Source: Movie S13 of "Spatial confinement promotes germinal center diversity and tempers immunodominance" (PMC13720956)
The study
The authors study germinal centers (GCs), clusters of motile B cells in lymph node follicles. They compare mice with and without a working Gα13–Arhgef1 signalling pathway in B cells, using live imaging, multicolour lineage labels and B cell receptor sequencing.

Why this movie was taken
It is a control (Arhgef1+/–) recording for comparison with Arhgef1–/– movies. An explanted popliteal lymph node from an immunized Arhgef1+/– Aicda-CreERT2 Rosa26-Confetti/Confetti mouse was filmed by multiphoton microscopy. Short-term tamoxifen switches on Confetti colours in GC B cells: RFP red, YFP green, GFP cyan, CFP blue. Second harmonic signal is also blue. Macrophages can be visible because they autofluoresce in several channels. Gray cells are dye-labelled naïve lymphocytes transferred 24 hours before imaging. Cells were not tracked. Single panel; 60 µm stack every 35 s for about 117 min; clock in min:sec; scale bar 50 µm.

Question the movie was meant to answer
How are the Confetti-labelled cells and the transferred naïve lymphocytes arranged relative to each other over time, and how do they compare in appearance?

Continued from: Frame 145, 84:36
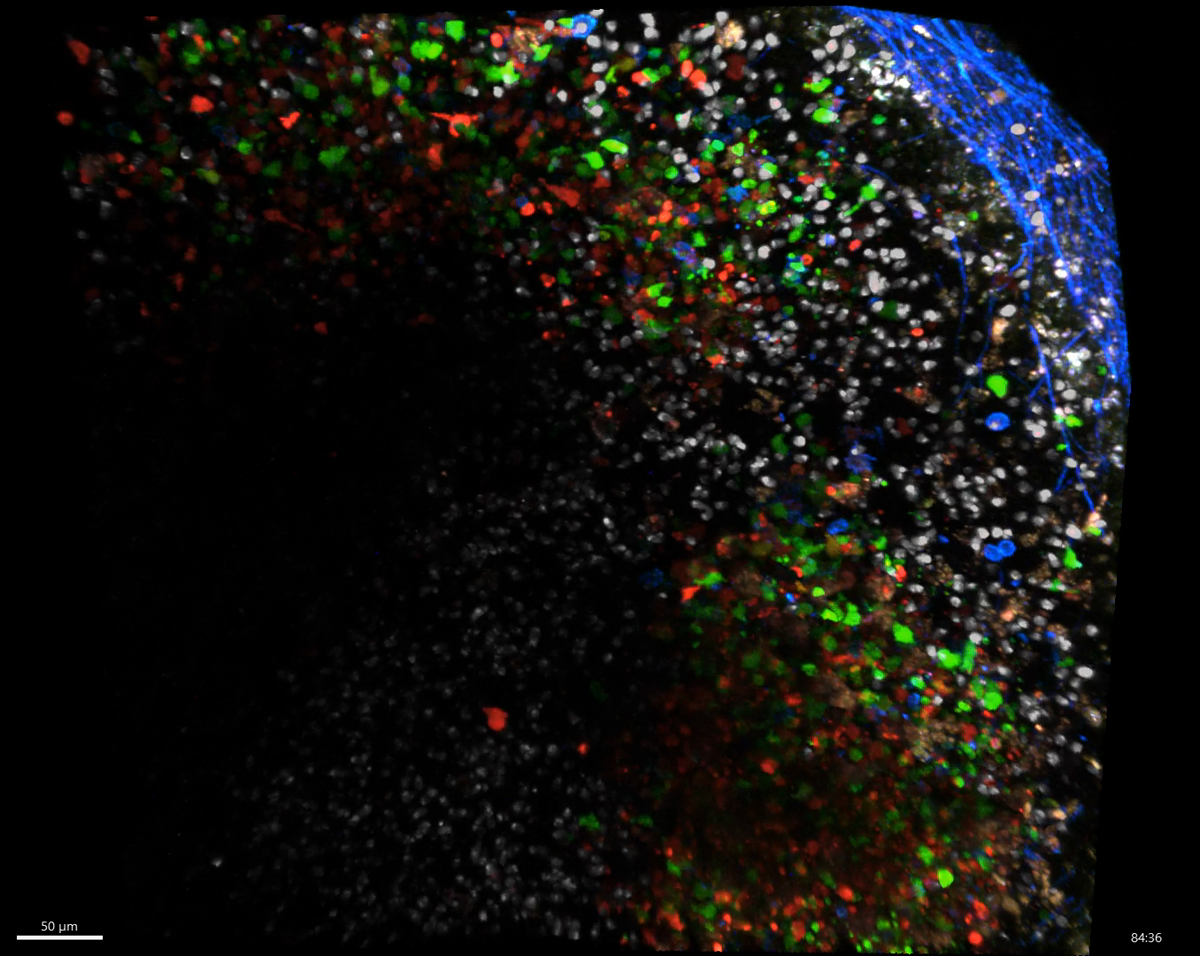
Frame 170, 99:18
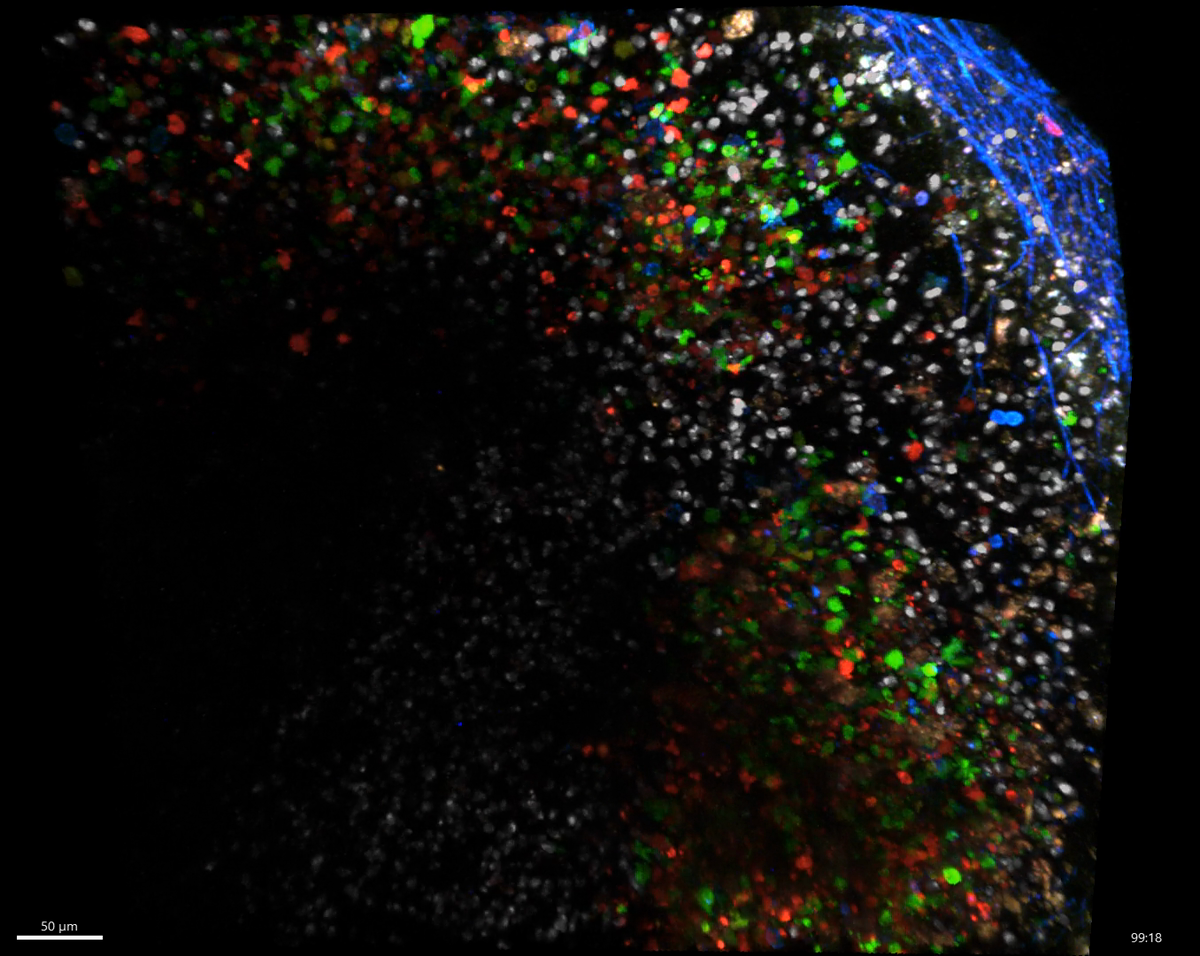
A third labelled cell divides outside the germinal centers. Near the capsule, the rounded CFP cell, long stationary, lengthens from about 89:20, notches by 90:30–91:05 and ends as two attached bodies of similar size. It splits in place with no second CFP cell approaching, so division, probably of a plasmablast, is well supported. Its former YFP contact had already moved off; it shrinks and is gone by 91:40, probably changing depth.

The upper germinal center's capsule side grows more mixed, Confetti cells spreading among naïve cells that have thinned there. A YFP cell flanking the upper cluster crawls over 20 µm between 94:36 and 99:18, going from rounded to angular without dispersing.

The ragged CFP/RFP-range cell keeps its heading, creeping about 25 µm along the lower cluster's tip at a nearly even pace and pressing past the granular macrophage there. It migrates, whereas tingible body macrophages do not (PMC7614509), so a labelled B-lineage cell remains a good reading and a dendritic cell only a guess.

The deep RFP cell vanishes by 86:57, and another RFP cell appears between the clusters at 99:18, both probably crossing the stack's edge. Naïve lymphocytes keep reshuffling, smaller, oval and sparse inside the lower cluster.

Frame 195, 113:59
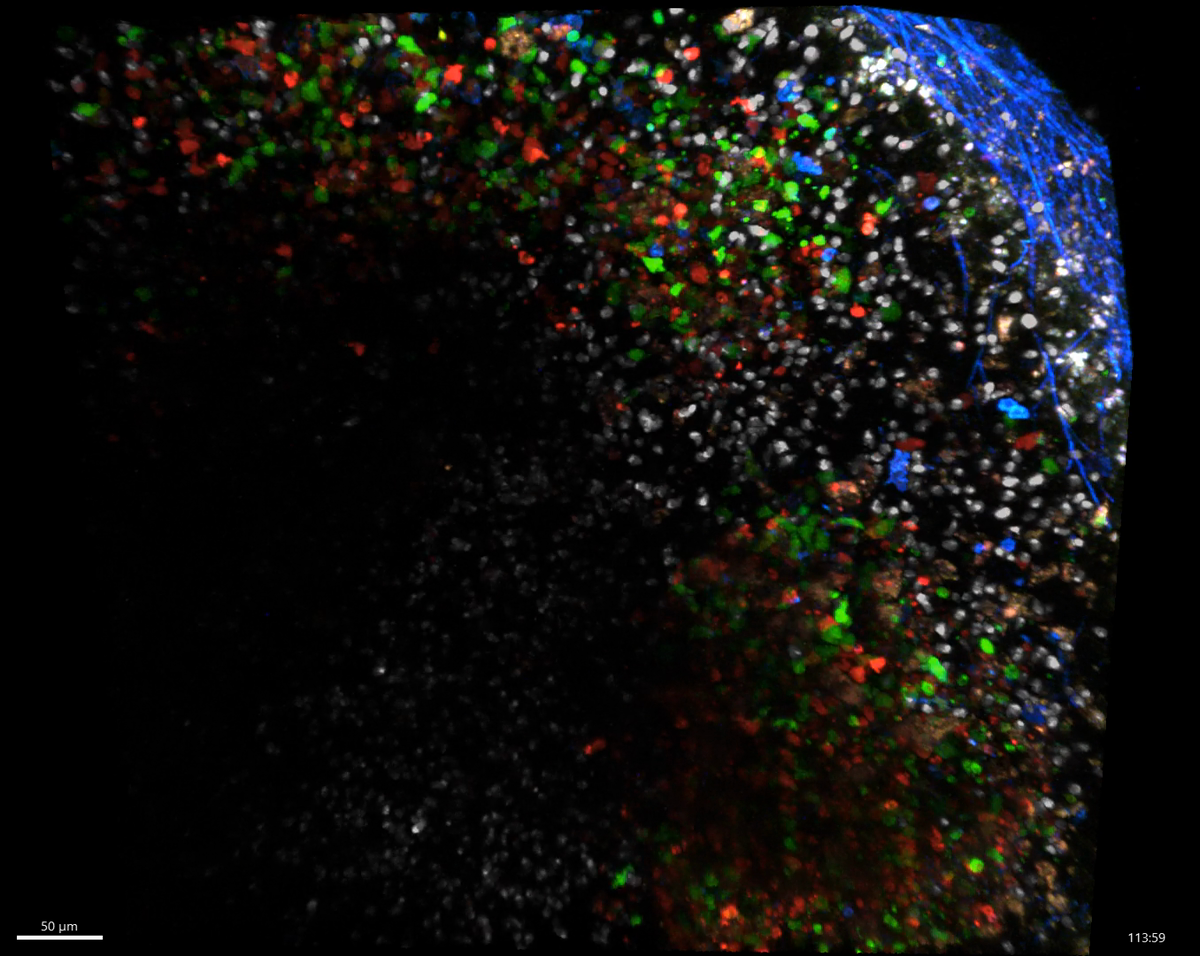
The germinal centers persist after nearly two hours, but they no longer look as sharply bounded as at the start. On the upper cluster's capsule side, Confetti and naïve cells mix up to about 50–60 µm beyond the original edge. Outward movement, a changing depth of view, or both could produce this. The lower cluster's labelled cells are now faint, yet naïve cells have not moved in.

The CFP/RFP-range cell beyond the lower tip turns round, moving about 20–25 µm away from it, mostly from 101:39 to 109:17, and spreads into a ragged, branched outline. Repeated turning with changing processes fits a wandering cell with membrane CFP; its type stays open. A granular, multichannel cell beside it stays in place, probably a resident macrophage.

On the upper cluster's capsule side, rounded RFP bodies of unequal size come into view from about 100:00, are a tight group by 103:00 and then hardly move. Unequal, immobile, rounded pieces suggest an apoptotic cell breaking up, though division or pairing is not excluded. The RFP cell between the clusters flattens and dims, probably deepening. The two CFP daughter cells near the capsule remain attached.

Naïve lymphocytes still reshuffle around the clusters, smaller and more uniform. Attributing the arrangement to Gα13–Arhgef1 requires the knockout comparison.

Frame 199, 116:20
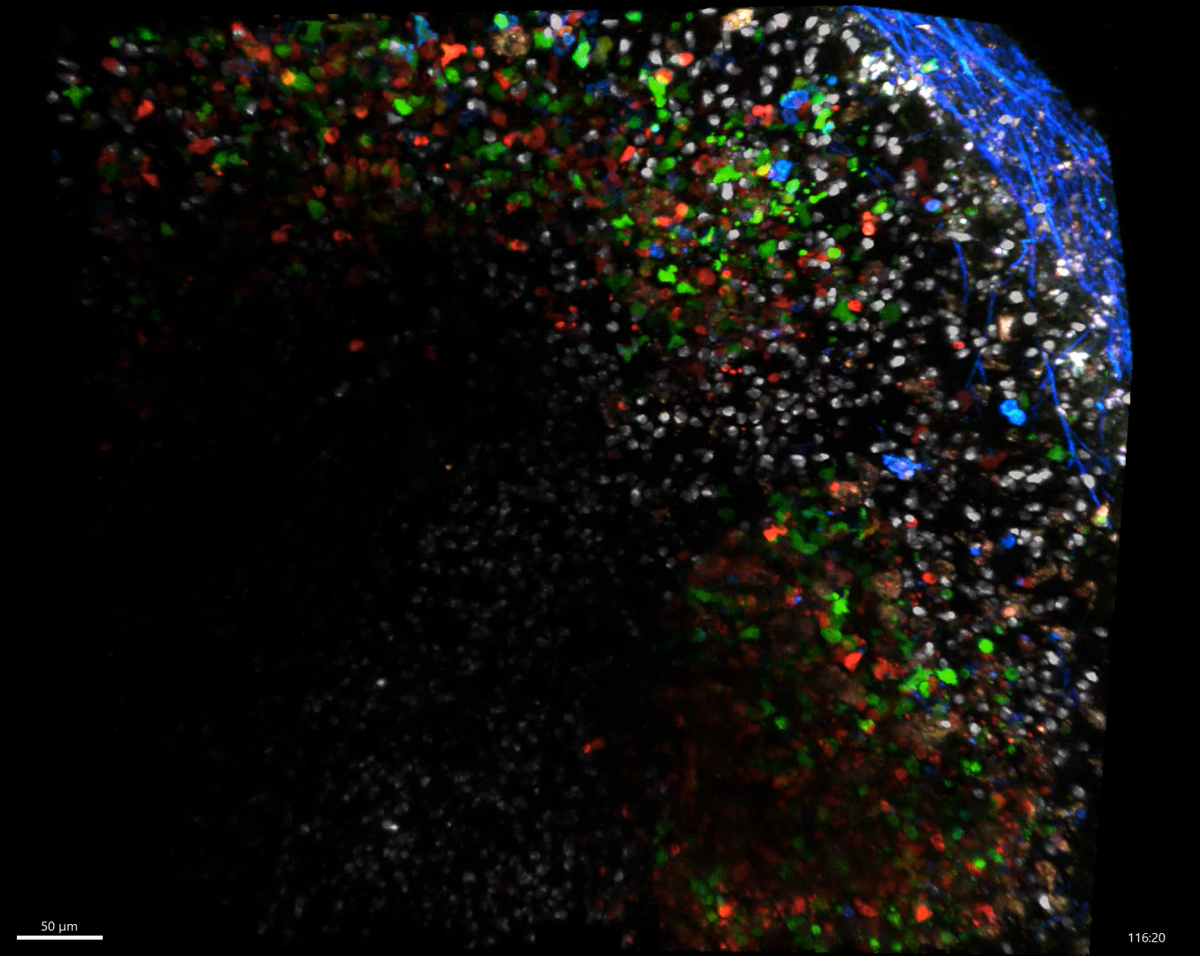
The germinal centers end the recording as two recognisable clusters, but the upper one now has a broad mixed fringe on its capsule side, where labelled cells probe and meet one another rather than streaming away. A YFP cell there stretches by 114:34 and crawls about 15–20 µm outward. From 115:10 it touches an RFP cell that elongates while hardly moving, and they remain in contact at 116:20. The lobed CFP cell beside the cluster goes the other way, shifting about 15 µm inward while changing shape. These opposite headings again fit two-way exchange, across a fringe rather than a sharp edge.

Beyond the lower cluster's tip, the ragged CFP-range cell reorients its processes with little displacement. A dim RFP body beside it fades separately, so some of its RFP-range signal may have come from a neighbour. The rounded RFP bodies stay grouped and still, and the paired CFP cells stay attached, as daughters may after division.

Naïve lymphocytes keep reshuffling, smaller, rounder and still almost absent from the lower cluster. This is the baseline for judging Arhgef1 loss; this control alone cannot show cause.

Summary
Germinal centers keep proliferating, mutating B cells together while naïve lymphocytes migrate around them. In other work, Gα13 and its effector Arhgef1 inhibit GC B cell migration and confine the cells to the niche (PMC11362015); this node retains one working Arhgef1 copy. From 0:00 to 116:20, two mixed-label clusters persist as their cells exchange neighbours. Individual cells move across or along the borders: an RFP cell leaves the lower tip's border by 17:38, a YFP cell reaches the upper edge by 23:30, one RFP cell draws back to the lower tip by about 35:00–35:50, and a YFP cell is seen leaving that tip at 52:53–56:24. Others pause, run or change depth. Three rounded, barely moving labelled cells outside the clusters split in two (18:48–20:34, 65:13–67:00, from 89:20), very probably divisions.

The borders do not stay equally sharp. From about 58:45–70:30, and more by 116:20, Confetti cells mix with naïve cells up to about 50–60 µm beyond the upper cluster's original capsule-side edge. Lateral drift is only about 8 µm in total and cannot explain that, but a shift in depth could. The lower cluster's detectable labelled area falls from about 43% to 7% while naïve cells inside stay near 1% or less and the capsule's collagen signal holds. Fading or depth change is therefore likelier than replacement or exodus.

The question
The movie answers this clearly for broad arrangement and appearance. Confetti cells concentrate in two clusters, while naïve lymphocytes fill the surrounding follicle and remain sparse inside (0:00, 17:38, 43:29). Some Confetti cells also lie outside throughout, and at the upper cluster's capsule side the populations intermingle by 70:30 and more by 116:20. Naïve cells are smaller, smoother, oval and fairly uniform, with a median outline of about 30 µm²; the intact Confetti cells followed outside are often 80–130 µm² and angular, stretched or lobed, although some are round and some labelled bodies are small fragments.

It answers only partly how arrangement changes, because cells were untracked and depth is unresolved. It cannot attribute confinement to Arhgef1 without the knockout movies.

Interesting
1. The upper cluster's capsule-side edge becomes a mixed zone (58:45–116:20). This could reflect outward GC cell movement or a different depth coming into view; naïve cells thin there rather than accumulate, which argues against naïve entry. Confidence is high that it looks mixed, low on cause. Drift-corrected three-dimensional tracking with a follicular dendritic cell label would test it.

2. Granular, multichannel cells stay inside the lower cluster and look more prominent late as Confetti signal weakens. They are probably tingible body macrophages, which are non-migratory (PMC7614509); greater prominence might mean more apoptotic cell uptake in the explant, or just Confetti fading. A ragged CFP cell that wanders nearby (60:31–116:20) differs in both motility and signal, and may be a labelled B-lineage cell whose membrane CFP shows its ruffles. Confidence is moderate on the macrophages, low on uptake and on the ragged cell. A CD68 or MerTK label with a caspase reporter would help.

3. Labelled cells divide outside the clusters: a YFP cell near the capsule, a CFP cell between the lower cluster and capsule, and a CFP cell near the capsule. Each splits in place into two similar bodies with no partner arriving. They are probably plasmablasts, still dividing away from the GC. Confidence is high on division, moderate on identity. A Blimp1 reporter with a cell-cycle marker would test it.

